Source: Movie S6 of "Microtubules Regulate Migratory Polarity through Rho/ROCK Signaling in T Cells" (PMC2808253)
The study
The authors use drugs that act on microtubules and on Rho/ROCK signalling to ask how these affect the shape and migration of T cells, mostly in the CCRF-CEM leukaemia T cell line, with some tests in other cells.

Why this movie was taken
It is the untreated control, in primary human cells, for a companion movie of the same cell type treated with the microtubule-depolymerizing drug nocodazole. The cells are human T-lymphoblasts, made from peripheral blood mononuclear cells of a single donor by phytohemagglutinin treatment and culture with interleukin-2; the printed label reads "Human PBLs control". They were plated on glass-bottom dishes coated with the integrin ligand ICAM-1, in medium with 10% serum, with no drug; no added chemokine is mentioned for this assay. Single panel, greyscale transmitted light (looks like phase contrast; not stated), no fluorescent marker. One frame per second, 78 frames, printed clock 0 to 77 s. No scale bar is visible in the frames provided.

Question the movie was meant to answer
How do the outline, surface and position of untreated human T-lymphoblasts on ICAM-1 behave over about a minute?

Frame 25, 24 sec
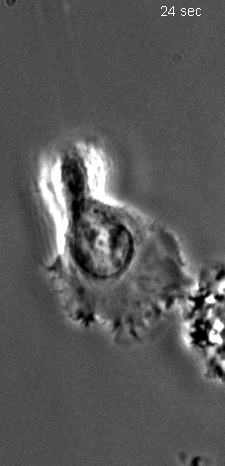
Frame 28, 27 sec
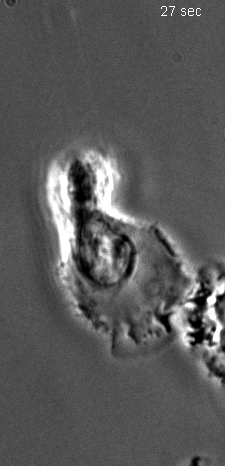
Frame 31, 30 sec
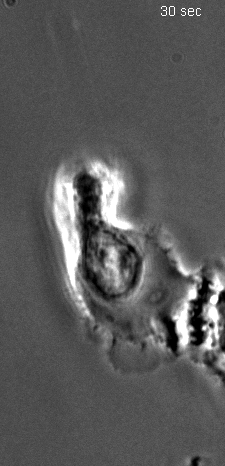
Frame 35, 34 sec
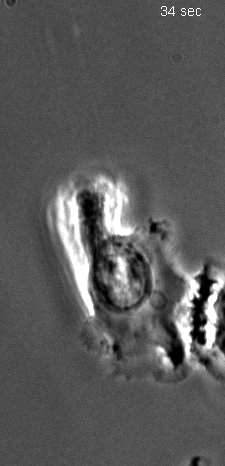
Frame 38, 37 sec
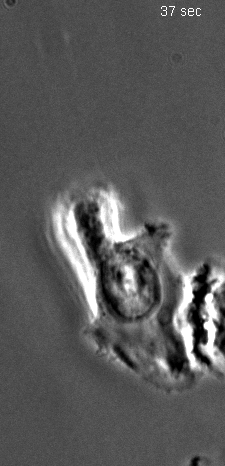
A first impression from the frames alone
Protrusion seems to alternate between the two sides of the front. Seen: a fan grows on the inner half (about 24-30 s), a flap opens at the outer corner (about 31-36 s), the inner lobe extends (37-41 s), the outer corner reopens (43-46 s), a fringe then persists beside the neighbour (46-50 s), the outer flap regrows (51-55 s), and the inner arc widens (53-61 s). The notes describe each as a patchy event but not as a left-right sequence. Inference: the two sides may compete for a limited pool of Rac activity, actin or membrane tension, or may be linked through adhesion release on the opposite side. The windows overlap, the front is briefly continuous near 37 s, and only about three cycles exist, so chance is a real alternative.

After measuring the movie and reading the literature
T cell's protrusions do not convincingly alternate sides
One crawling human T cell pushes out different patches of its front at different moments, but there is no secure left-right rhythm: the outer patch is a lingering side flap, the statistics depend on how the edge is measured, and the same cell shows no alternation before it meets its neighbour.

Tests that cannot be run, or went against alternation, come first. No second untreated lymphoblast was supplied, and there is no Rac, actin or tension reporter, so repetition and mechanism are untestable. In the same cell before contact (frames 2-23) tip and outer flank show no antiphase by either measure, over only 22 frames. In the one usable other movie, an isolated control leukaemia cell, the two front halves move together or are unrelated, with imperfect outlines.

The cell crawls down and right over ICAM-1, meets a neighbour at about frame 24 and squeezes past. The individual events are real: a thin fan at frames 25-31, a small outer flap at 31-39, tip extension at 37-42, a larger outer flap from about 43, and a wide arc from about 54. The stage is steady and no frames repeat.

Two parts of the description fail. The outer corner does not open three times: the later flap is one continuous structure from about frame 43 to 70, with two advance pulses. And the regions are not mirror halves. The nucleus travels at 69 degrees; the measurable inner fan, at about 70-95 degrees, sits on the leading tip, and the larger flap sits on the flank. The true neighbour-side edge is largely hidden.

Whether tip and flank alternate during contact depends on the method. Laboratory-frame normal velocity gives -0.41 to +0.11, none significant, and only 14 of 240 overlapping sector pairs reach p<0.05. Cell-centred rays are negative in all 240, 85 of them at p<0.05, and one pair survives cubic detrending. Centre motion alone does not produce this. Synthetic alternation was significant only when large, so modest antiphase is not excluded. There are four switches at unequal intervals.

I favour patchy protrusion at one front plus a flap lingering on the flank while the body passes and turns (about 60%), although the flap also grows actively. Deflection by the neighbour is about 20%, since the negative ray correlation appears only with contact, but this is one encounter. Competition is about 12%.

The passages and figures examined (Figs 1, 6, 8, 10, S1) report nothing of this; the movie is cited only as a control for blebbing. Bumps that stay on the surface while alternating sides, and alternating pseudopods, are established in Dictyostelium, and inhibition of a second pseudopod in neutrophils. What would be new is only the cell type, in one uncertain example.

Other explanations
(1) The neighbour deflects protrusion outward (about 20%). For: negative ray correlation only after contact, not in frames 2-23; heading turns outward during contact and back to 56 deg after frame 62. Against: 1 encounter; the outer flank also protruded before contact, about frames 7-11 (a check map); the cell is still beside the neighbour after 62. (2) Competition for a shared limit (Rac, actin, tension), about 12%. For: ray anticorrelation. Against: method-dependent, absent before contact, two outer flaps only, both regions advance together near frames 44-46; no reporter, so mechanism untestable here. (3) A wave travelling along the edge from tip to flank, about 5%. For: diagonal bands. Against: partly expected from the body passing a lingering flap; the normal-velocity map is patchier. (4) Segmentation artefact alone, about 3%: flaps are visible by eye, but halo and thin edges probably add to the disagreement between methods.

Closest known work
Nearest: PMC3305346 (opened), Dictyostelium: protrusions start at the front and pass back along roughly alternating sides; side bumps are stationary relative to the surface. Same: a flap left on the flank as the body advances. Different: cell type, and alternation measured in many cells. Left as new: only the cell type, in one uncertain example. PMC2668753 (opened): about 2000 Dictyostelium pseudopods; splits alternate right/left about 3 times more often than not, one about every 15 s. PMC7725310 (opened): in Dictyostelium, neutrophils and others an extending pseudopod strongly inhibits start of a second, the competition idea; no T cells in passages read. PMC3914813 (opened): model of transient lamellipodia, citing laterally travelling protrusions. PMC2994845 (opened): T-lymphoblasts on ICAM-1 with spreading lamella and raised uropod, no alternation in passages read. PMC3310873, PMC2920832 (not opened; abstract openings): alternating-pseudopod models. Searches for T-cell alternation gave no direct match.

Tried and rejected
Ray-based velocity as sole evidence: depends on sector and detrending and had no synthetic control of its own. The idea that centre motion alone made the negative r was rejected (frozen outline r = +0.63). Dark-pixel count of the flap dropped: it keeps rising after the flap has gone. S5 correlation void (mask hardly moved) and first S4 outline swamped by halo; the tighter S4 outline fails in some frames.

